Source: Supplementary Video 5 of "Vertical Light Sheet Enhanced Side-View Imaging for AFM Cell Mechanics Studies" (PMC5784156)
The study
The authors combine atomic force microscopy (AFM) with a vertical light sheet and a small 45° mirror, so that a living cell is seen from the side while force on it is measured. They use it to study compression and adhesion.

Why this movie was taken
It is the adhesion measurement. A 5 µm fibronectin-coated bead on an AFM cantilever was pressed onto a human ovarian cancer cell (SKOV3, on a fibronectin-coated polyacrylamide gel), held about 10 s, then withdrawn upwards at constant speed; the video covers the withdrawal. Top panel: side view, greyscale; Vybrant labels membrane and SYTO 83 labels nucleic acid (nucleus), shown together. Lower left: force during the earlier indentation (not filmed here). Lower right: force during retraction, with a moving black dot for the current time; positive is compression, negative is pulling. Axes in nN and seconds. Images were taken at 50 frames per second. The image width is given as 20 µm for the companion Video 4; for this one it is not confirmed.

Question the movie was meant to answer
When the bead is pulled away, do the cell membrane and nucleus move or change shape, where and when, and how does this relate to the force trace?

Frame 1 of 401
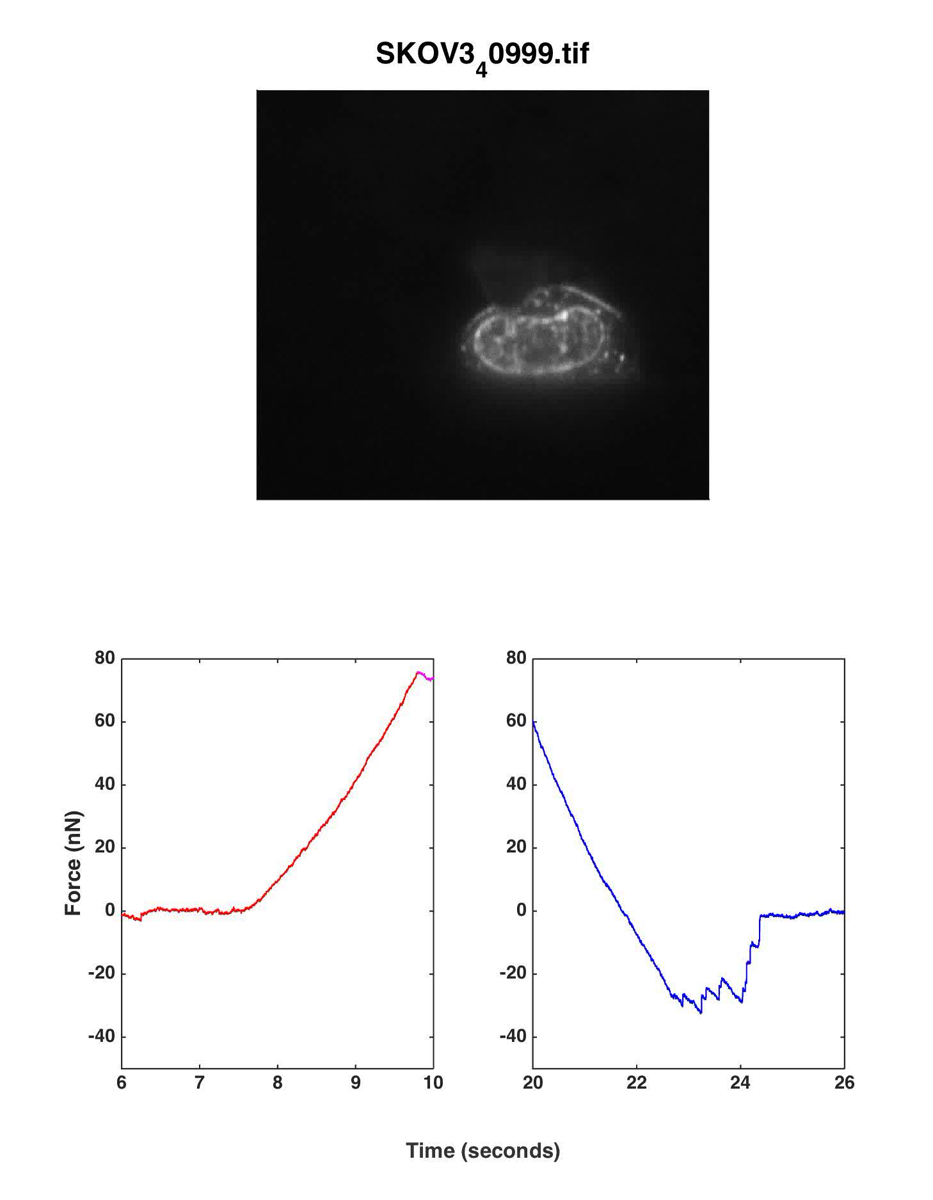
This is a single SKOV3 ovarian cancer cell seen from the side, still squeezed between the fibronectin-coated bead above and the soft gel below. Its plasma membrane is normally tied to a contractile actin cortex, and integrins binding fibronectin anchor it to the gel. The cytoskeleton links the cortex to the nucleus through nuclear-envelope proteins, and lamins and chromatin make the nucleus relatively stiff. During the hold, integrins on the upper surface have probably bound the bead as well. Withdrawal will test how strong those bonds are and whether pulling on the membrane also moves the nucleus.

At present the load reaches the nucleus. The bead, faintly visible as a wedge, presses over one half of the nucleus, not its middle, and flattens that shoulder, with only a thin layer of cell between. A shallow notch in the upper face lies beside the bead, nearer the nuclear centre, so it need not be the bead's imprint. Membrane and vesicle-like cytoplasm stand higher next to the bead, probably partly displaced by it. The bright nuclear rim may combine envelope or ER membrane with peripheral chromatin, since both dyes are shown together.

No time dot is visible yet, but the image number at 50 frames per second suggests about 20 s, when force is near 60 nN. That is below the earlier peak of about 75 nN, consistent with viscoelastic relaxation during the hold, perhaps plus the first unloading.

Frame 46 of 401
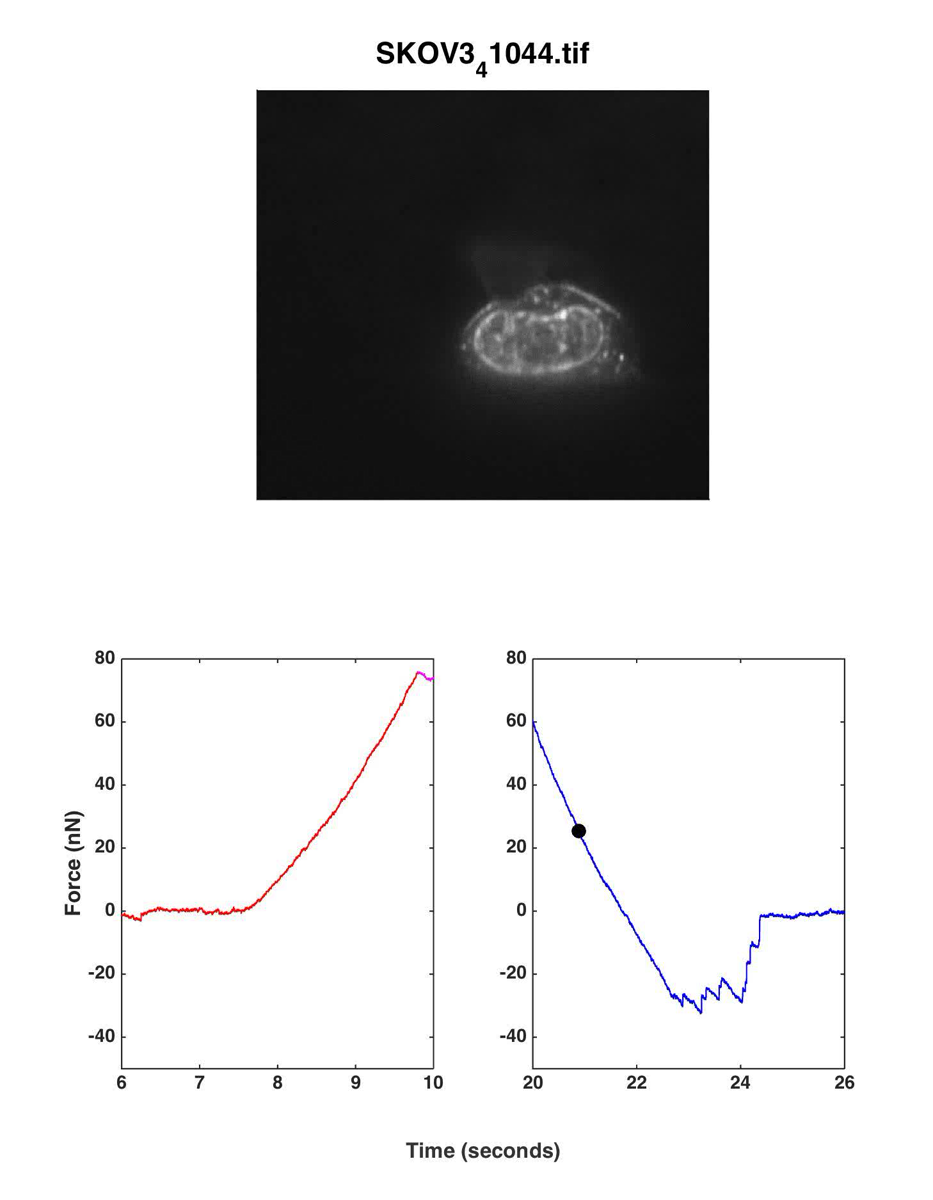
The cell is being unloaded but not yet pulled, and it is already springing back. Over about 0.9 s the compressive force falls from near 60 to about 25 nN, and the dot, now visible, confirms that filming began at about 20 s. The nuclear shoulder beneath the bead rises by roughly 0.4–0.5 µm (lengths are rough, scaled from the bead), and the membrane above it by slightly more. The lower face of the nucleus also rises, by about 0.1 µm, so the gel beneath is probably rebounding too. The membrane on the far side of the cell hardly moves, so this is recovery under the bead and not drift of the whole image.

The nuclear surface therefore recovers while the load falls, as expected if cortex, nucleus and gel share the compression as springs in series. The cantilever straightening also means the bead itself moves less than its base.

The force falls smoothly, without steps, so there is no sign of bonds breaking. Integrin-fibronectin links may already be carrying some tension at the contact edge, but net compression would hide it.

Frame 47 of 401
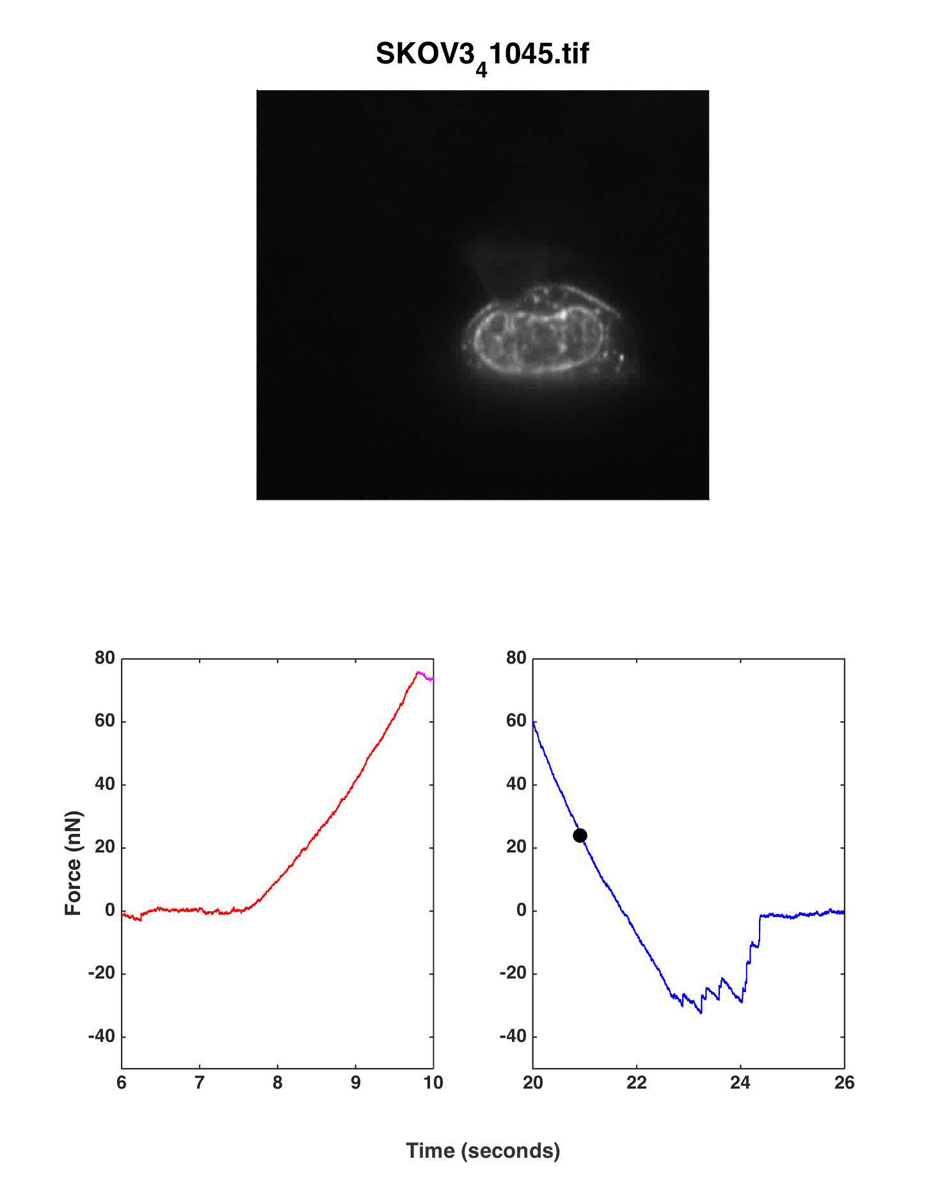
The cell does not visibly change over this single 20 ms step. The bead still presses on it, with compression easing only from about 25 to 24 nN along the same smooth slope. The nucleus keeps its dished upper face, and the membrane and vesicle-like cytoplasm beside the bead stay where they were. The slight dimming also affects the empty background, so it does not indicate loss of membrane or chromatin label.

This stillness is expected, because a drop of about 1 nN should produce only a tiny elastic recoil of cell and gel, and slower rearrangement of the cortex or flow of cytoplasm would need longer to show. It therefore cannot tell us whether the nucleus is recovering passively or is already coupled to the bead through integrins and the cytoskeleton. That test comes once the net force turns negative, about 0.9 s later on the trace.

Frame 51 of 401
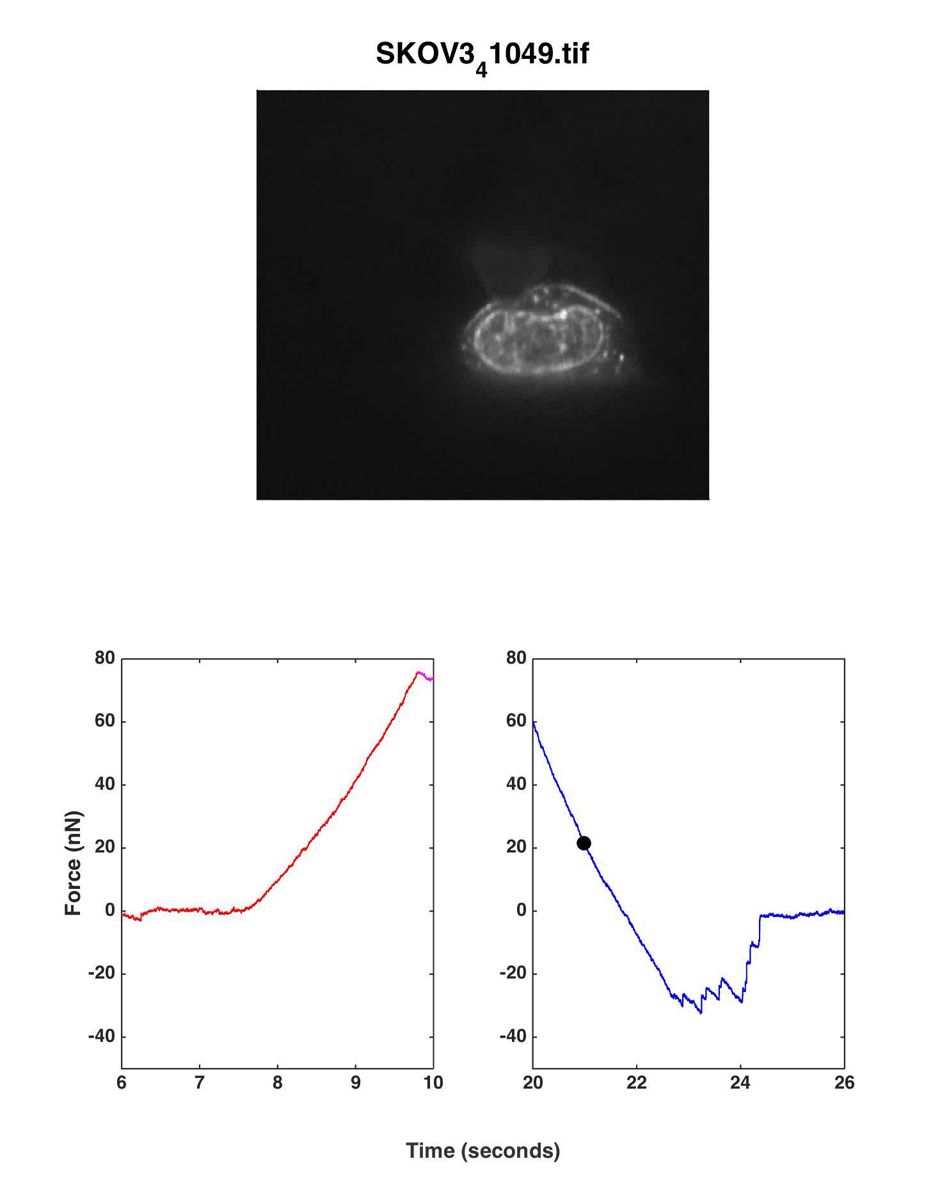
The cell is still being unloaded, and its recovery continues in steps too small for the eye. Over these 80 ms compression falls from about 24 to 21–22 nN, while the nuclear surface beneath the bead rises by only about 50 nm, in line with its rate since filming began. The notch in the nucleus and the raised membrane and vesicle-like cytoplasm beside the bead look the same. The whole field, including the empty background, brightens slightly, so this is not a change in either label.

The force is now falling at about 30 nN per second, compared with an average near 40 since filming began. The bead-cell-gel contact is therefore softer at this lower load, probably because the compressed region bears on a smaller or less strained area, though slow viscoelastic recovery could contribute. The decline remains smooth, with no step that would suggest adhesive bonds rupturing, but net compression would still mask tension at the contact edge.

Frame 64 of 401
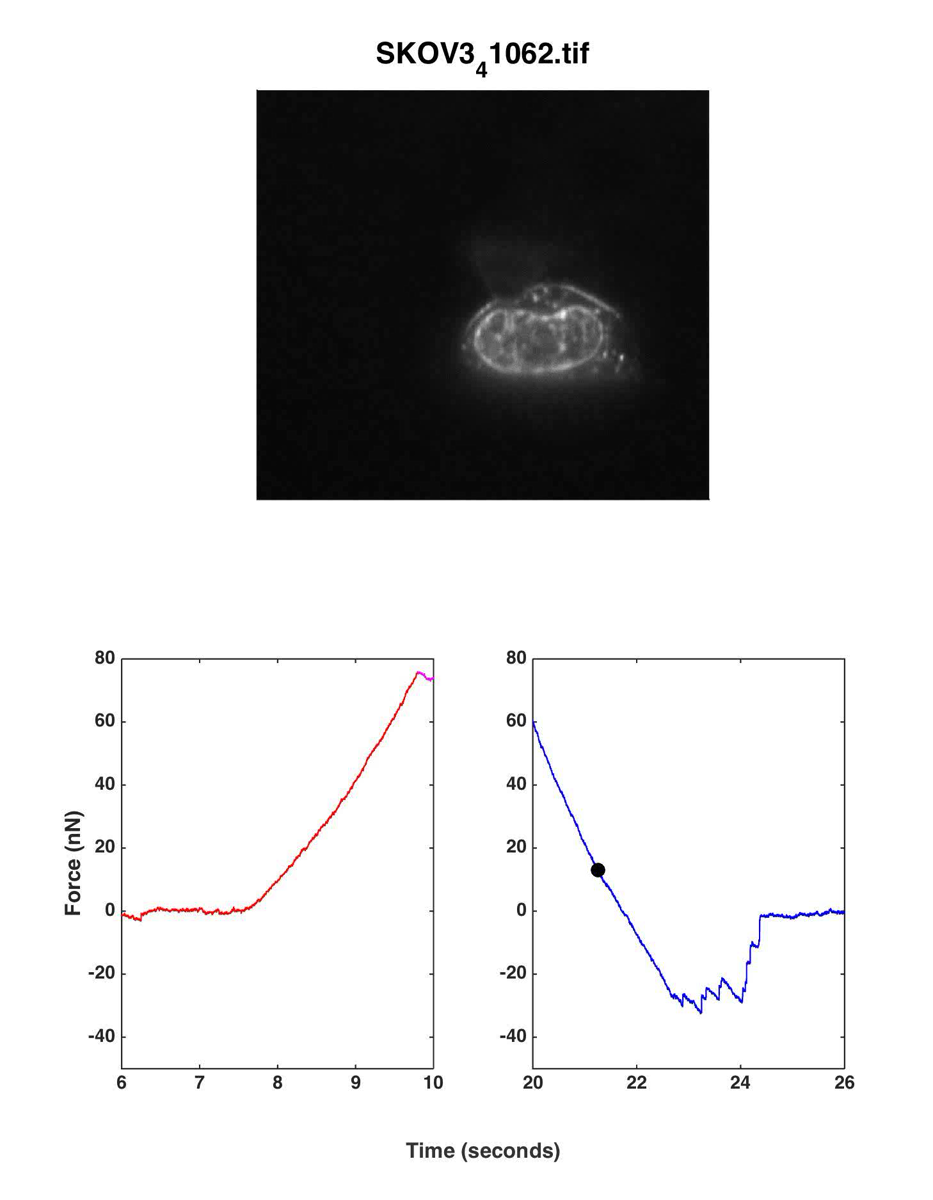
The cell is still being unloaded, and both membrane and nucleus keep recovering beneath the bead. Over about 0.26 s compression falls from roughly 21 to 13 nN, so less than a fifth of the 75 nN peak remains. The nuclear shoulder under the bead rises by a further 0.1 µm or so, the lower face of the nucleus lifts slightly with it, and the hollow in the membrane has become clearly shallower than at the start. Vesicle-like cytoplasm beside the bead has moved up as well. The notch nearer the middle of the nucleus remains.

Nuclear surface and load therefore change together, which argues against a nucleus left behind by the bead. The surface rises less than the membrane above it, so the layer of cortex and cytoplasm between bead and nucleus is also thickening.

The force keeps falling smoothly at just over 30 nN per second, so the softer response persists without any rupture step. Net force should reach zero in about half a second.

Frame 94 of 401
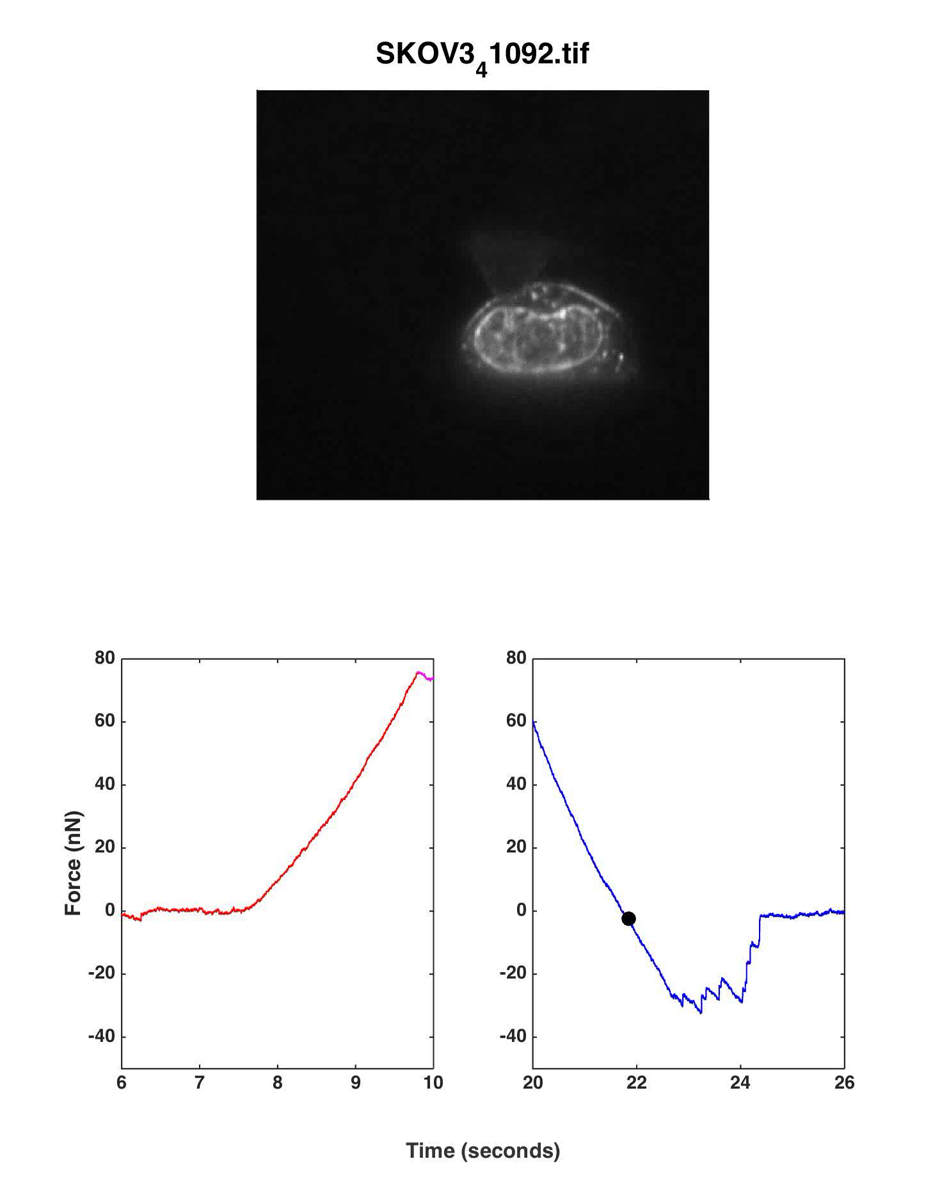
The cell has passed from being pressed to being pulled: force crosses zero at about 21.75 s and is now about −2 to −3 nN. A non-adherent surface would simply have let the bead go near zero, so the cell must now be holding it, most likely through integrin-fibronectin bonds formed during the hold, though the trace cannot identify the molecules.

Membrane and vesicle-like cytoplasm beneath the bead have risen with it and now fill much of the former hollow; the membrane there is more than 1 µm higher than at the start. The faint wedge above is the bead, not a membrane tether. The nuclear shoulder under the bead has risen by about 0.25 µm since the last view and by nearly 1 µm in all, about a tenth of the nucleus's height, and it is rounding up. The lower face has risen by about 0.2 µm in all.

Most of this recovery happened under net compression, so it is mainly elastic and viscoelastic rebound of cell, nucleus and gel. The notch beside the bead remains. Force continues through zero at roughly 26 nN per second without a step, so no bond rupture is resolved.

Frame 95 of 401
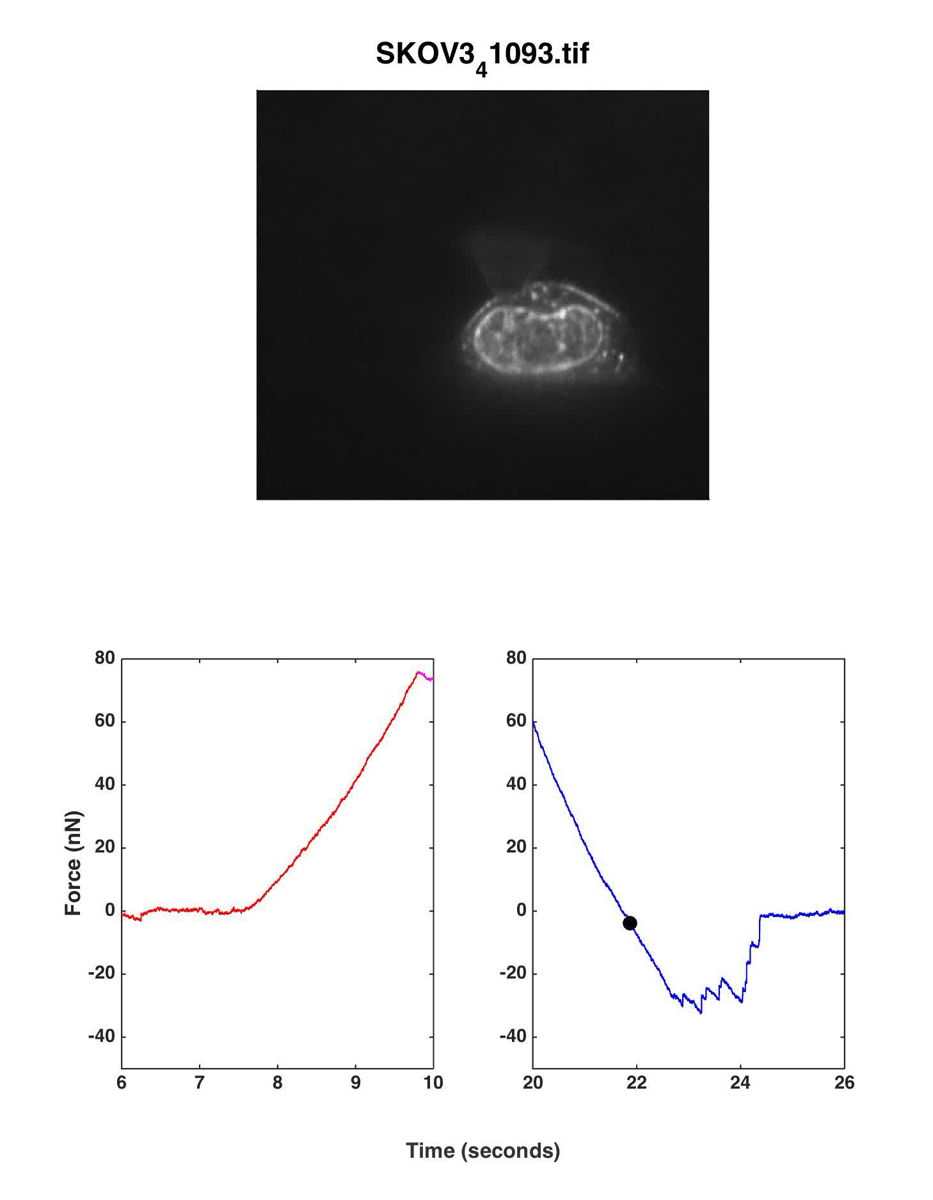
The cell stays attached as the pull grows slightly, from about −2 or −3 to nearly −4 nN, with no visible change in shape over this 20 ms step. The nucleus keeps its partly recovered shoulder and central notch, and its lower face stays where it was. The overall brightening includes the empty background, so it does not report a change in either label.

Membrane and vesicle-like cytoplasm beneath the bead hold the raised position noted in the last frame. That position is therefore not single-frame flicker, although one more frame cannot show whether the surface is still rising with the bead. At so small a net pull, the adhesive links, probably integrin-fibronectin, and the cortex behind them are likely only beginning to be stretched. The force shows no rupture step, and whether this tension reaches the nucleus remains untested.

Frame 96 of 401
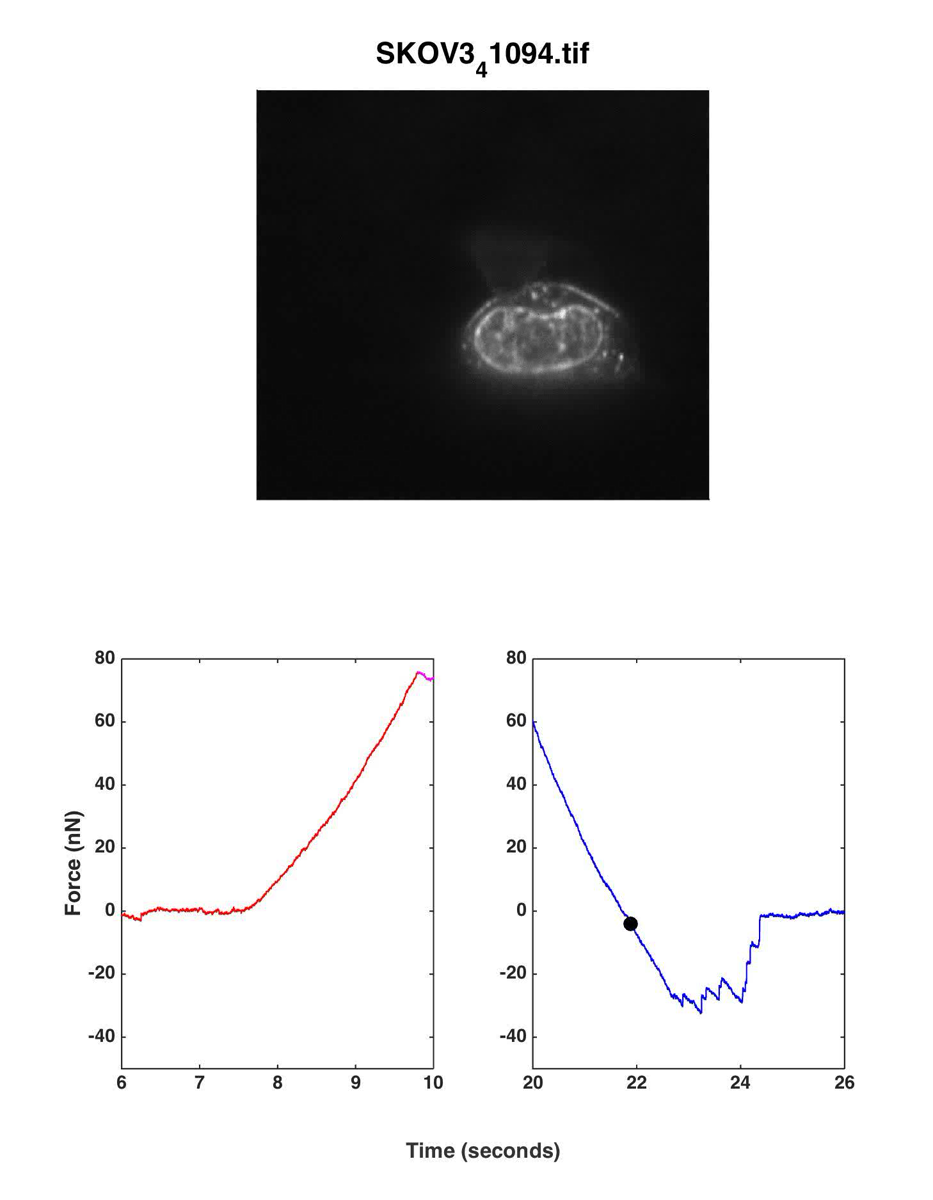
The cell is still held to the bead, and neither membrane nor nucleus visibly changes over this 20 ms step. The net pull stays near −4 nN, roughly an eighth of the maximum of about −32 nN that the trace reaches later. Membrane and vesicle-like cytoplasm beneath the bead keep their raised position for a third sampled frame, and no further rise can be measured in one step. The nucleus keeps its rounding shoulder under the bead, its notch and its lower face in place. The dimming includes the empty background and so says nothing about either label.

The adhesive links, probably integrin-fibronectin, are therefore bearing the small load without a resolvable rupture. Any stretch of the cortex, cell or gel in one step is likely too small to see, so this interval cannot show whether tension reaches the nucleus.

